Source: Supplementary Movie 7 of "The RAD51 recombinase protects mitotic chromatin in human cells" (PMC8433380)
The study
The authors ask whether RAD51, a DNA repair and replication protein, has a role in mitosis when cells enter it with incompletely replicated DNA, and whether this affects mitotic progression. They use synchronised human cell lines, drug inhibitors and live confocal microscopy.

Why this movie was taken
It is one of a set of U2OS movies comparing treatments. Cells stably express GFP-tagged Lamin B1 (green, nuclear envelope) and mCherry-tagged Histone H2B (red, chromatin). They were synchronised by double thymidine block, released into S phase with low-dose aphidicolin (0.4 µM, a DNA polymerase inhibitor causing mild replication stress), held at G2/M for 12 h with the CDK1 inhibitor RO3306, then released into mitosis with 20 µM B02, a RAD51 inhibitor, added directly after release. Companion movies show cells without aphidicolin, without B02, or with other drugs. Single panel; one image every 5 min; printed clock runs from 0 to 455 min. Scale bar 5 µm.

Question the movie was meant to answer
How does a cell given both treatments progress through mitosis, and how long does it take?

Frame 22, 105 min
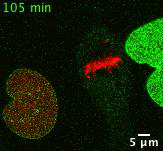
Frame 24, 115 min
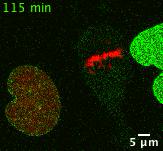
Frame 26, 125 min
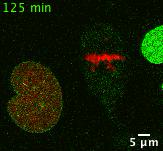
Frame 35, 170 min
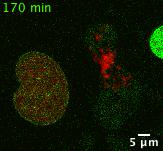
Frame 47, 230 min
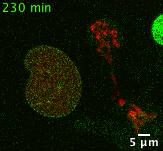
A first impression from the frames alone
The cell appears to leave mitosis without a recognisable anaphase: chromatin leaks from the plate piecemeal, then the cell narrows around a mass still at the equator. Seen: H2B pieces leave both faces of the plate from about 130-140 min while most of the band stays in place. By 155-170 min the band has broken into clumps, and the Lamin B1 haze narrows into two lobes with a dense mass left in the waist. That mass stays there until about 195 min and is drawn into strands by 205 min. Two matching sister sets are never seen. Established: cohesion fatigue scatters chromatids during a long metaphase while cyclin B stays high, whereas furrowing needs CDK1 activity to fall. Inference: the cell may pass from partial cohesion fatigue into slippage or late anaphase, with some chromosomes already split and others still joined. That mixed route would explain both the scattered chromatin and the persistent central mass. The background anticipates delay but not this type of exit.

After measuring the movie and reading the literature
A ragged, hour-long anaphase through a pinched waist
In one doubly treated cell, after a long wait at metaphase, a few chromosome pieces leave early, the cell narrows around chromatin left at its middle, and only about 50 minutes later does that chromatin part into two masses joined by a thread.

This rests on one cell in one optical slice, without kinetochore, cyclin B, spindle or membrane markers, so cause is untested.

The cell breaks its envelope near 0-5 min and holds a plate for over two hours, well above the roughly 70-min median plotted for this treatment. At 135-145 min small pieces lie off the plate while 95-98% of visible H2B stays within 4 um of it. Between 150 and 165 min the plate breaks up and the cell narrows at its level from about 14 to 8 um, then to about 5 um by 180 min. A dense mass occupies the waist until about 200 min. The first reader's description of frames 27-42 holds.

The title does not. Its window ends just before the decisive step. Between 205 and 220 min the halves move from 16 to 30 um apart and the middle empties, leaving two masses of about 56 and 44% of visible H2B joined by a thread. That is a late, tangled bipolar division. Companion cells without mitotic aphidicolin part cleanly within 5-10 min in 4 of 4 movies.

Lamin B1 serves as a rough clock. It loads on chromatin 10-15 min after separation in 3 of 3 timed companions. Here it loads on the lower mass at 225-230 min, soon after the late split but about 70 min after narrowing began; the upper mass shows only a weak step. Either exit came near 210-220 min after an early partial constriction, or anaphase began near 160 min and trapped chromatin delayed exit, as slowed separation is known to do. The movie cannot decide.

Early shedding is seen in 2 of 6 cells, both APH-S: this one and Movie 9, which had aphidicolin instead of B02. It is absent from the APH-S-only cell. It is therefore not shown to depend on RAD51. Long metaphase is known to scatter chromatids, as are drugs that stall replication, U2OS included. The paper scores aberrant mitoses at similar rates with and without B02 after aphidicolin.

Measurements against my reading: about two thirds of plate signal left the slice beforehand, with bleaching explaining only a quarter, so missing sister sets may be partly a matter of plane; pieces near a pole at 10-45 and 105-125 min may be unaligned chromosomes. I put partial cohesion loss followed by obstructed anaphase at 45%, and severe bridging alone at 40%. Both are known failures; what remains new is their timing in one cell.

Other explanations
1. One anaphase starting about 155-165 min with severe bridges or non-disjunction, lamin return delayed by chromatin near the midzone; about 40%. For: plate break-up and narrowing coincide; slowed chromosome motion delays cyclin B loss and exit in published work; the paper scores many bridges and lagging chromosomes. Against: pieces leave from 135 min with 95% or more of in-plane H2B still in the plate, unless they are unaligned chromosomes. 
2. Slippage without chromatid separation; about 5%. Against: two masses of about 56:44 part to 30 um before lamin returns. 
3. Optical-slice effect as the whole explanation; about 7%. For: two thirds of in-plane H2B is lost before the event and the H2B axis swings between about 52 and 86 degrees, so matching sister sets could be missed. Against: it does not make the waist, strands and thread. 
4. Dying cell or phototoxicity; about 3%. Against: the lower nucleus reforms and enlarges. The fate of the upper mass was not followed out of the field.

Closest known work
Nearest, PMC3149067 (opened by passages): long metaphase causes scattering by uncoordinated cohesion loss, and some cells exit with chromatin in two or three masses. Same: pieces first, equatorial remainder, multi-mass exit. Differs: scattered state lasts 10-25 h, HeLa and RPE1, no replication stress, no waist around an equatorial mass in the passages read. 
PMC5732777 (opened by passages): olaparib in S phase and other drugs that stall replication cause metaphase delay and chromatid scattering, about 20% of U2OS cells with olaparib. Differs: metaphase-like arrest and death; no B02 hit. 
PMC6706241 (opened by passages): slow chromosome separation delays cyclin B loss and exit; supports rival 1. 
PMC1820851 (abstract only): Rad21 depletion gives asynchronous sister separation in anaphase. 
PMC8390553 (abstract only): replication stress may cause premature cohesion loss. 
PMC4686863 (abstract only): non-disjunction and aborted cytokinesis with Topo II inhibition in PICH-null avian cells. 
Left as new: only the timing in one cell, a waist 65-75 min before lamin return with chromatin in it, after APH-S + B02.

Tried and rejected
Row-wise green width measured background and was dropped; the outline replacing it fails at 185 and after 210 min, and its automatic 'waist' before 155 min falls on the cell's tail, so the profile at plate level was used. Two-half separation is misled in single frames by neighbours (Movie 6 at 35 min, Movie 9 at 115-120 min); those values are not used, and the partings there are read by eye. The pooled lamin ratio rises early by catching bright haze; per-mass values were used. Movie 9 lamin shows no rise by its end at 130 min (18.8-19.9) and cannot time exit; Movie 4 lamin values were cut off in the output. Slippage and pure focus loss considered and found insufficient.

